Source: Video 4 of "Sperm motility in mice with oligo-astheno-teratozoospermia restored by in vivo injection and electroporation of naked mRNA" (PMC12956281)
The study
The authors inject naked mRNA into the testes of living adult mice, apply electric pulses so that cells take it up, and test this as an approach to a genetic male infertility. Their model is the Armc2 knockout (KO) mouse, which lacks the protein ARMC2.

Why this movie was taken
It is one of a set of sperm recordings made under different conditions; the others are of wild-type mice and of KO mice after Armc2 mRNA injection. The caption of this one names only Armc2 KO epididymal sperm, so they are taken to be from untreated animals. Sperm were released from the cauda epididymis into M2 medium for 10 min at 37°C, then filmed at 37°C in an 80 µm deep chamber with a computer-assisted sperm analysis system (CASA, Hamilton Thorne CEROS II). Single greyscale panel, no fluorescent marker described; blue rectangle and maker's logo are overlaid. The stated analysis setting is 60 Hz, 30 frames; this file has 36 frames, so its real timing is unsure. No scale bar or clock. The paper does not identify individual objects in the field.

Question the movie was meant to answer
What is the motility of epididymal sperm from Armc2 KO mice?

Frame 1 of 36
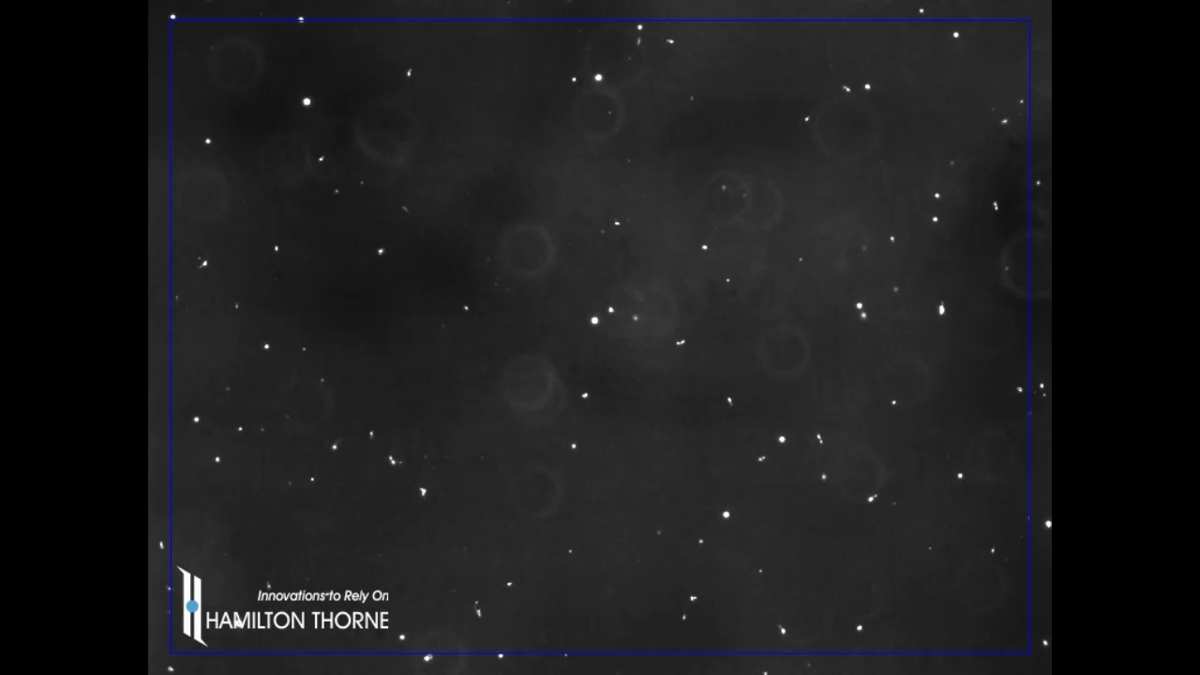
Sperm from the cauda epididymis, the store where mouse sperm finish gaining the ability to swim, have been released into warm medium and lie scattered, mostly singly, in a shallow chamber. A normal mouse sperm has a hooked head and a flagellum roughly 120 µm long; inside it, dynein motors powered by ATP slide the microtubule doublets of the axoneme, while radial spokes and the central pair coordinate that sliding into a propagating bend. From other work, ARMC2 carries radial spokes into growing flagella in the alga Chlamydomonas (PMC8789290); in Armc2-deficient mice, sperm flagella are absent, curved or short, and lack the central pair (PMC13246696). Because a mature sperm can hardly rebuild its axoneme, a fault made in the testis should persist here.

The recording asks whether any of these cells can still propel themselves, giving the baseline against which mRNA rescue is judged. The small elongated or paired bright bodies are probably sperm heads, and a few carry a stub one to two head lengths long, straight or gently curved; the rounder ones could be round germ cells, droplets or debris. No long flagellum is resolved, whereas the wild-type recording from this system shows many heads trailing a long, curved tail. That fits shortened or missing flagella, although dimmer lighting could hide a thin tail. One frame cannot reveal motility; the test is whether these bodies change position or swing about.

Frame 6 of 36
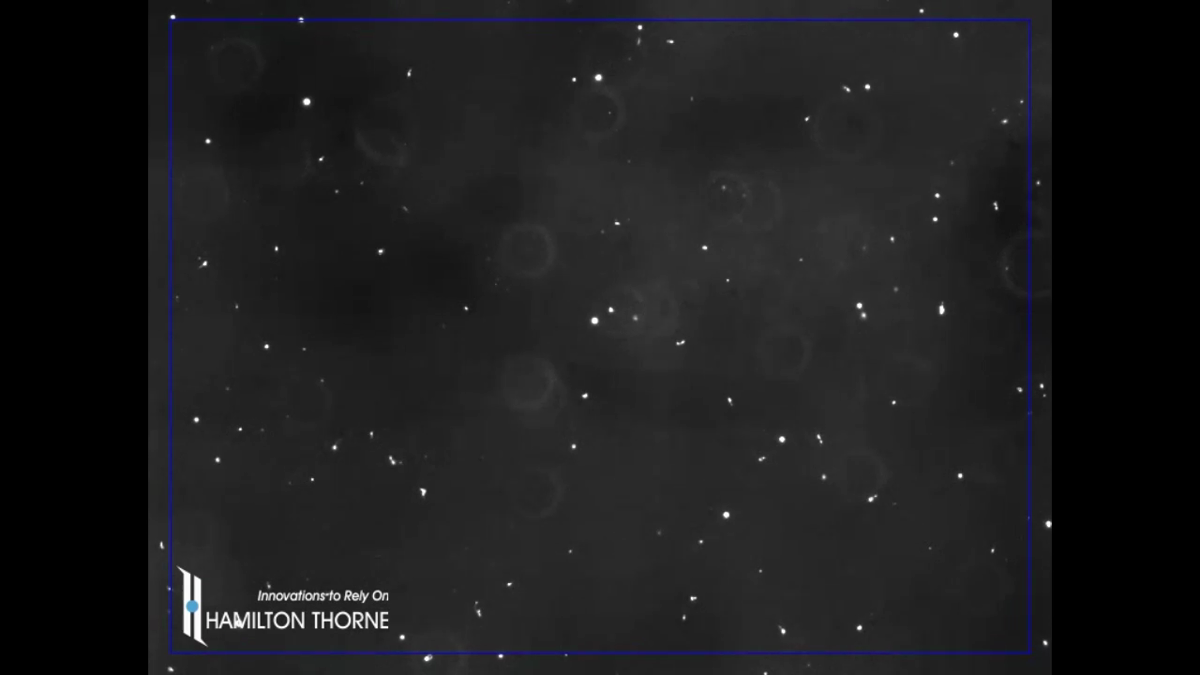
No sperm has propelled itself over this interval: every head-like body keeps its position and its orientation, including the elongated and paired ones, where a beating tail should swing the head from side to side. If the stated 60 Hz applies, about 80 ms has passed. Whatever the true frame rate, the wild-type recording is a direct comparison if it was saved the same way: over the same five frame steps about half of its sperm-sized bodies leave their place, while here none does.

This fits flagella that cannot build a propagating bend, as expected if the central pair is missing or the tail is too short, but dead cells or sperm stuck to the glass would look the same. The medium is not visibly carrying the cells along either, so the stillness is not masked by drift. Slow or intermittent twitching could still escape so short a stretch.

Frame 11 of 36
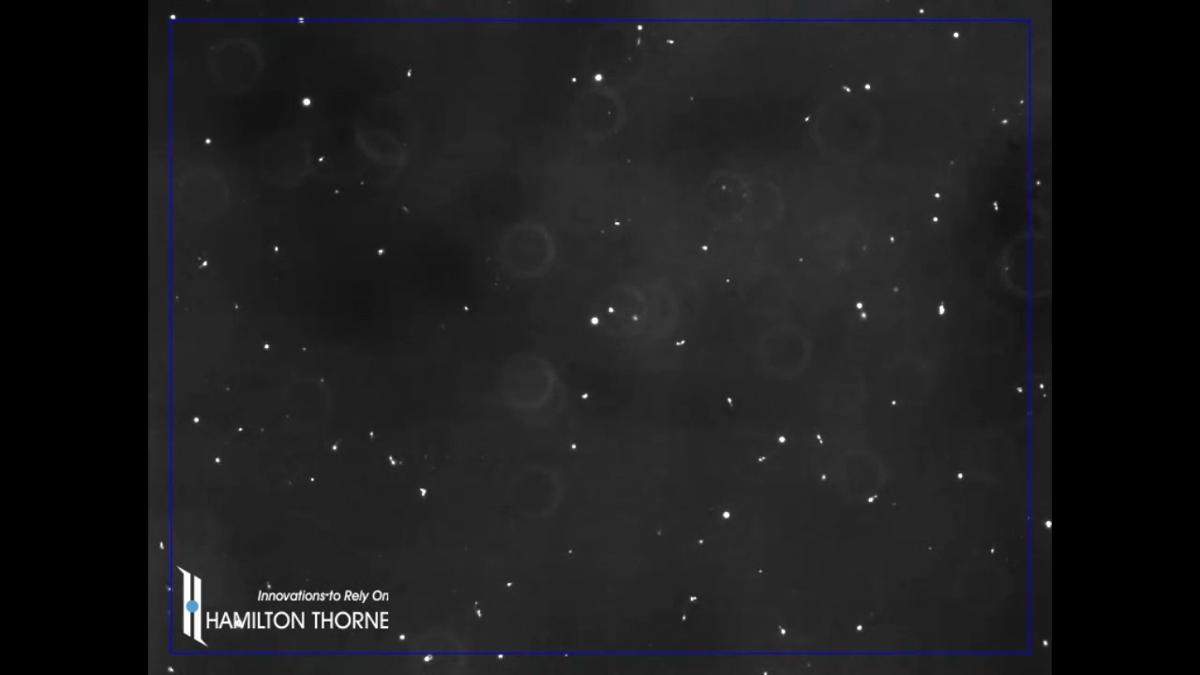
The sperm remain motionless: each head-like body holds its place and its angle in every frame, including the elongated and paired ones. If 60 Hz applies, observation now spans about 170 ms, roughly one beat of a normal mouse sperm: beats of about 6-9 Hz are reported in bicarbonate medium and about half that without it (PMC4354980). A beating cell should therefore have swung its head through much of a cycle, so it is now less likely that a short glimpse simply missed a regular beat.

Stillness does not require sticking to the glass. By a rough estimate, Brownian motion would move a body several micrometres long by only a few tenths of a micrometre in this time, probably too little to see here, so a free but inert cell would look the same. The simplest reading is still an axoneme that cannot turn dynein sliding into a bend, but with no viability marker the movie cannot separate that from dead cells.

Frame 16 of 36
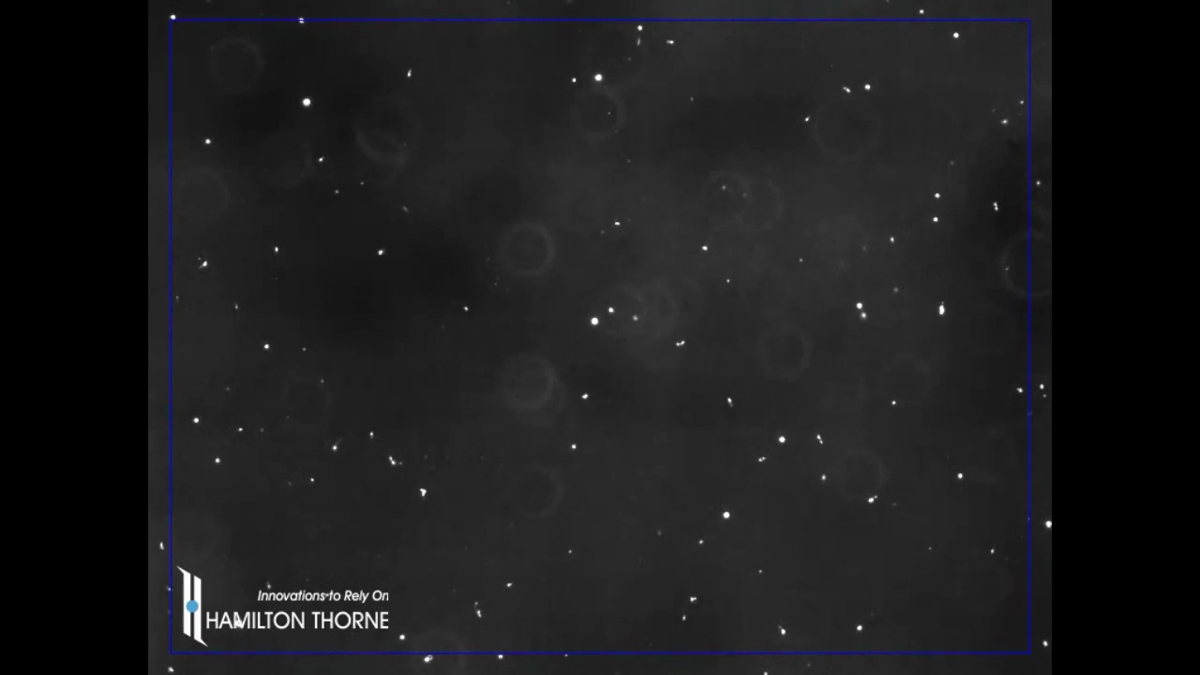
The sperm are still completely immotile: none advances, turns or rocks its head over this interval. If 60 Hz applies, the recording now spans about 250 ms, long enough for a normal swimmer to cover roughly 25-50 µm and for a beat as slow as 4 Hz to complete a cycle.

The stillness is also shared by the whole visible population. Scattered cell death would probably leave some swimmers among the dozens of bodies here, so a common cause is more likely, such as the same axonemal defect in every sperm. Lack of fuel is a weak explanation, because M2 normally supplies glucose, pyruvate and lactate. In the wild-type recording, taken as handled the same way, more than half of the sperm-sized bodies leave their place over as many frames, so the procedure itself allows ordinary swimming. That control cannot exclude a mishap confined to this one sample, which would also still every cell.

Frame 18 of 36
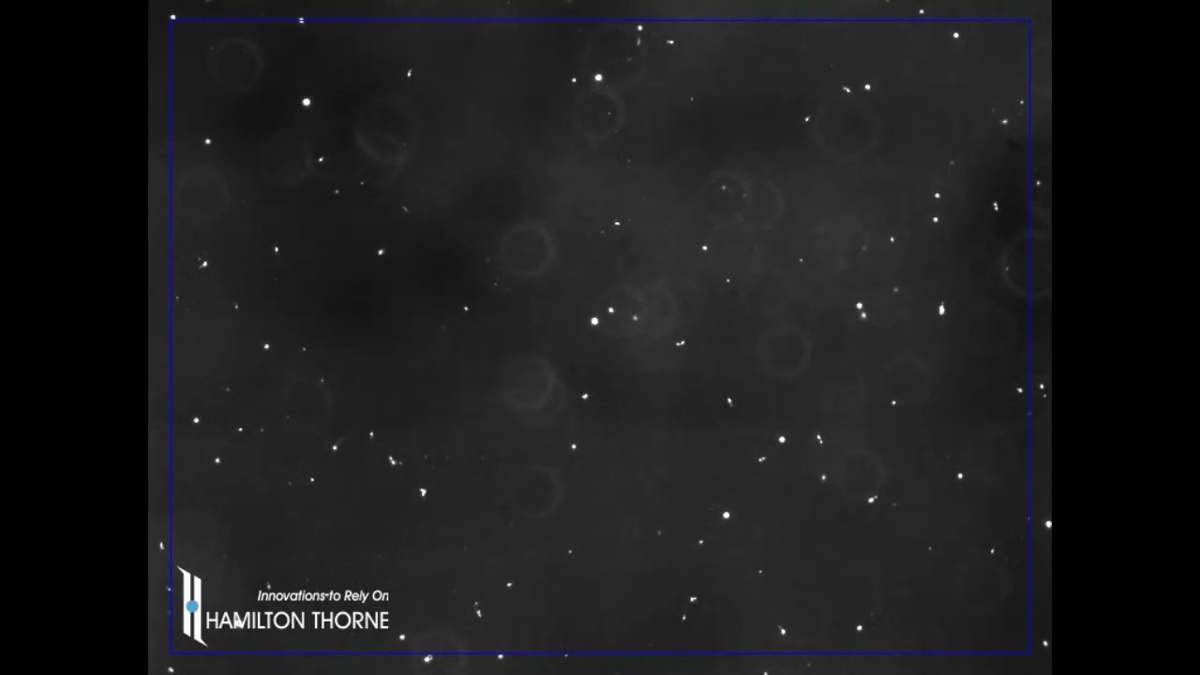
The sperm stay immotile. Over these two frame steps, about 33 ms at 60 Hz, no head shifts or turns, so the interval is too short to add much on its own.

Brightness gives a second, weaker sign. A mouse sperm head is flat and hooked, so a cell that rolls or tilts as it beats should usually scatter a changing amount of light. Here the elongated and paired bodies keep the same shape and brightness, which suggests that they are not rolling in place either. The fainter bodies are just as steady; if some of these are cells at other depths in the chamber, sticking to one glass surface would not explain the stillness of all of them, though they could equally be small debris. An axoneme unable to form a bend remains the likeliest cause, but viability is still untested.

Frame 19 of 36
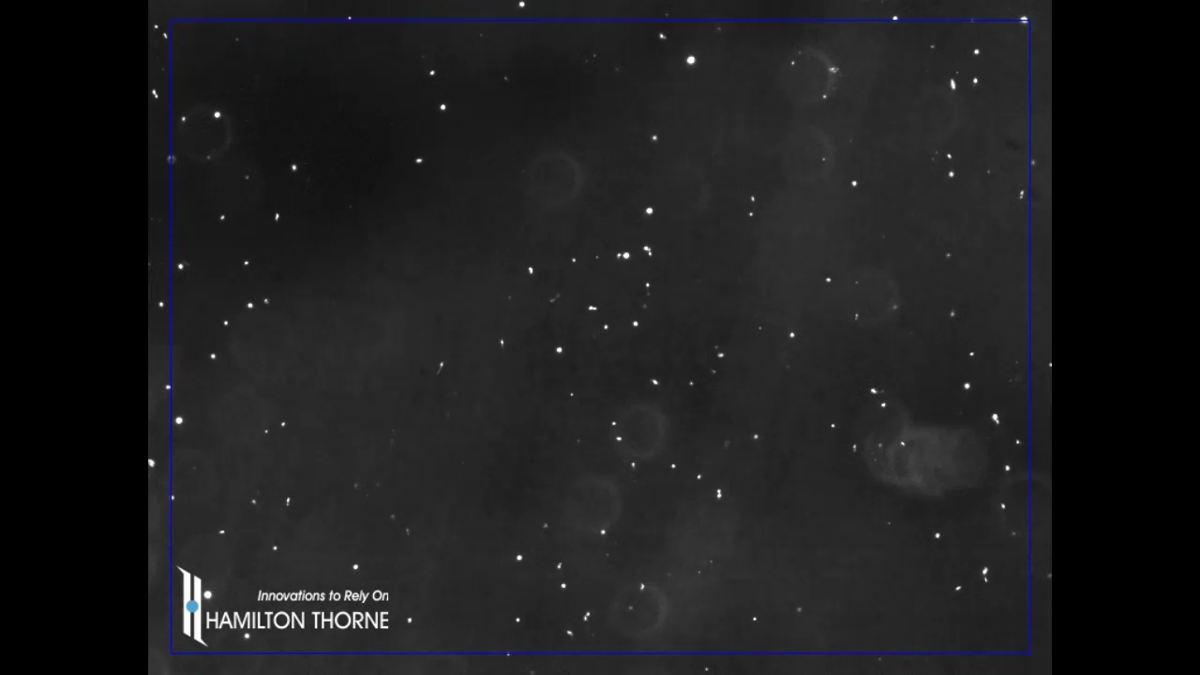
The sperm did not move here: the recording has jumped to a different field. Every body is in a new arrangement within one frame step, the faint out-of-focus background included, which no swimming or flow could produce. Immotility in the first group therefore rests on frames 1-18 alone, about 280 ms if 60 Hz applies, and the clock starts again for this second set of cells.

CASA normally samples several fields, because one may happen to hold mostly dead or stuck cells. If these sperm are also still, a defect shared across the preparation becomes more likely, though poor handling would affect both fields too. As in the first field, a few bodies taper into a short, faint extension, probably a head with a stubby or partly resolved flagellum, and none trails the long tail that this system resolves on wild-type sperm. That fits the short tails reported without ARMC2 (PMC13246696), but a thin, dim end piece could still be missed. Motility here cannot be judged from a single frame.

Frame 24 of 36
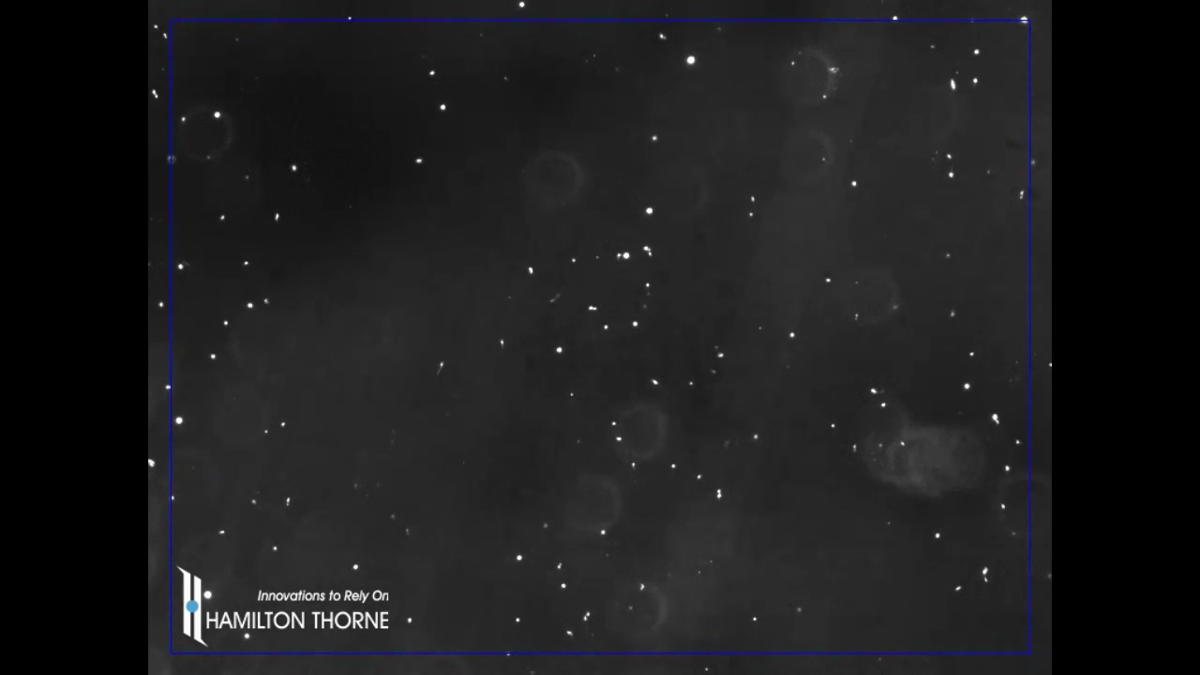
The sperm in this second field are immotile too. Over five frame steps, about 80 ms at 60 Hz, no head advances, turns or rocks. The most useful cell is one of those with a short, faint extension: if this is a stubby or partly resolved flagellum, it stays straight and at the same angle to its head, so no bend is seen travelling along it.

Finding the same stillness in two separate groups of cells makes a local patch of dead or stuck sperm less likely, and favours a cause shared across the preparation. From other work, flagella lacking radial spokes or the central pair are often paralysed even though their dyneins remain, because sliding on opposite sides of the axoneme is no longer coordinated. That probably applies here, but the window is still under one slow beat, and general cell death remains untested.

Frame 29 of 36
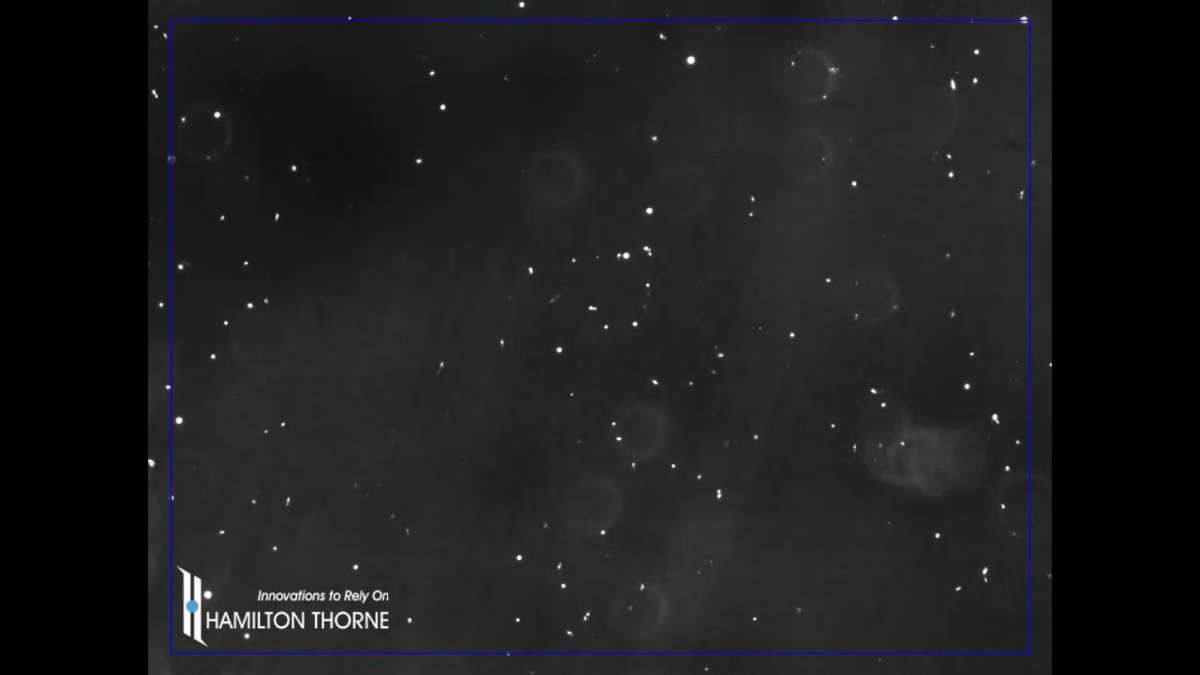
The sperm in this second field remain immotile: over five more frame steps no head shifts or swings, and the cell with a short, faint extension still holds it straight and at the same angle. If 60 Hz applies, this group has now been watched for about 170 ms, roughly one beat of a normal mouse sperm, so a regular beat is unlikely to have been missed entirely here too.

The neighbours add an indirect test. A beating flagellum stirs the fluid around it and should usually jostle loose bodies nearby, yet closely spaced bodies keep their spacing. If some of them are free in the medium, this argues against vigorous beating by tails too faint to resolve, though weak twitching would go unnoticed. Paralysed or severely shortened axonemes remain the likeliest cause, but the movie cannot tell which, nor exclude cell death.

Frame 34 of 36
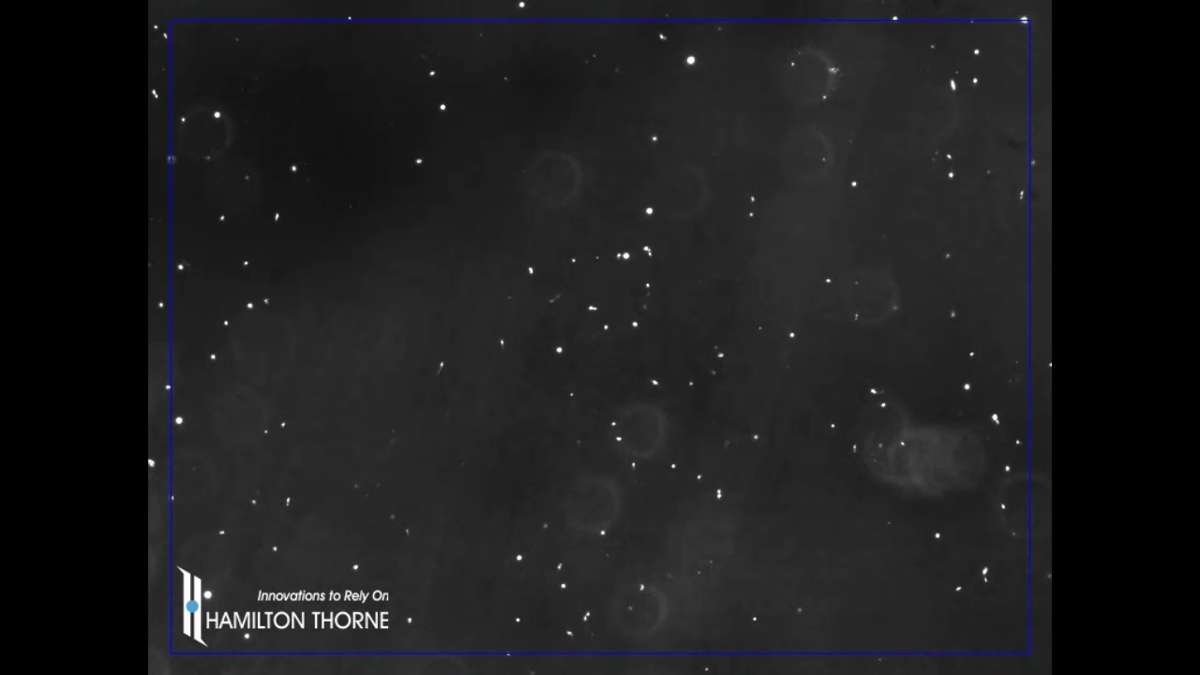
The sperm in this second field are still immotile: no head advances, turns or swings, closely paired bodies keep their spacing, and the cell with a short, faint extension holds it at the same angle. This group has now been watched for about 250 ms if 60 Hz applies, nearly as long as the first, so the two fields agree over similar periods; a beat slower than about 4 Hz could still be missed.

Immotile sperm in the cauda are no contradiction, because fluid flow and contractions of the duct wall carry sperm through the epididymis without their swimming. The handicap comes later: from other work, mouse sperm need their own motility to pass the uterotubal junction and penetrate the zona pellucida. If this stillness reflects axonemes built without ARMC2, the injected mRNA would have to act in developing germ cells, while flagella are being assembled. Cell death remains untested.

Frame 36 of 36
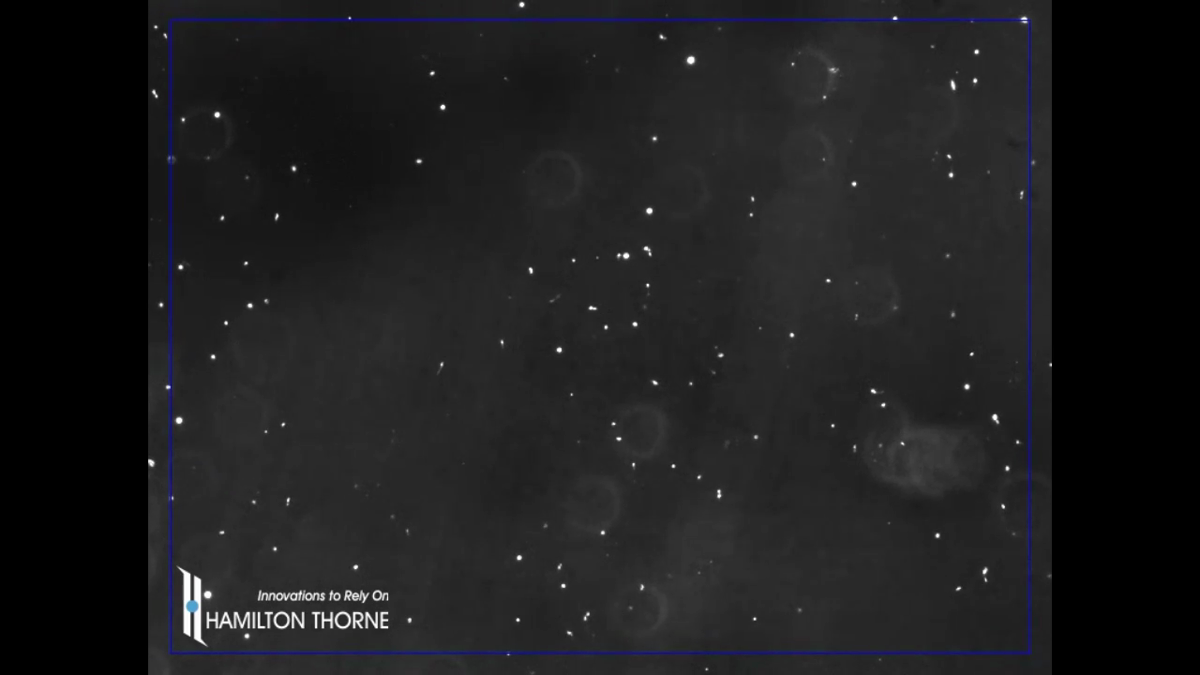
The sperm stay immotile to the end: over these last two frame steps no head moves or turns, and the cell with the short, faint extension keeps it straight. The second group has now been watched for about 280 ms if 60 Hz applies, matching the first, and neither shows a single swimmer.

This gives a baseline with no visible progression, against which even a few swimming sperm after mRNA injection would stand out. That matters because electroporation probably reaches only some germ cells, so a rescue would be expected to be patchy. The baseline has limits: if roughly a hundred of the bodies across both fields are sperm, a motile fraction of a few percent could still be missed.

The likeliest cause remains axonemes assembled without ARMC2 that cannot form a propagating bend. Viability staining would test cell death, and electron microscopy the missing structures.

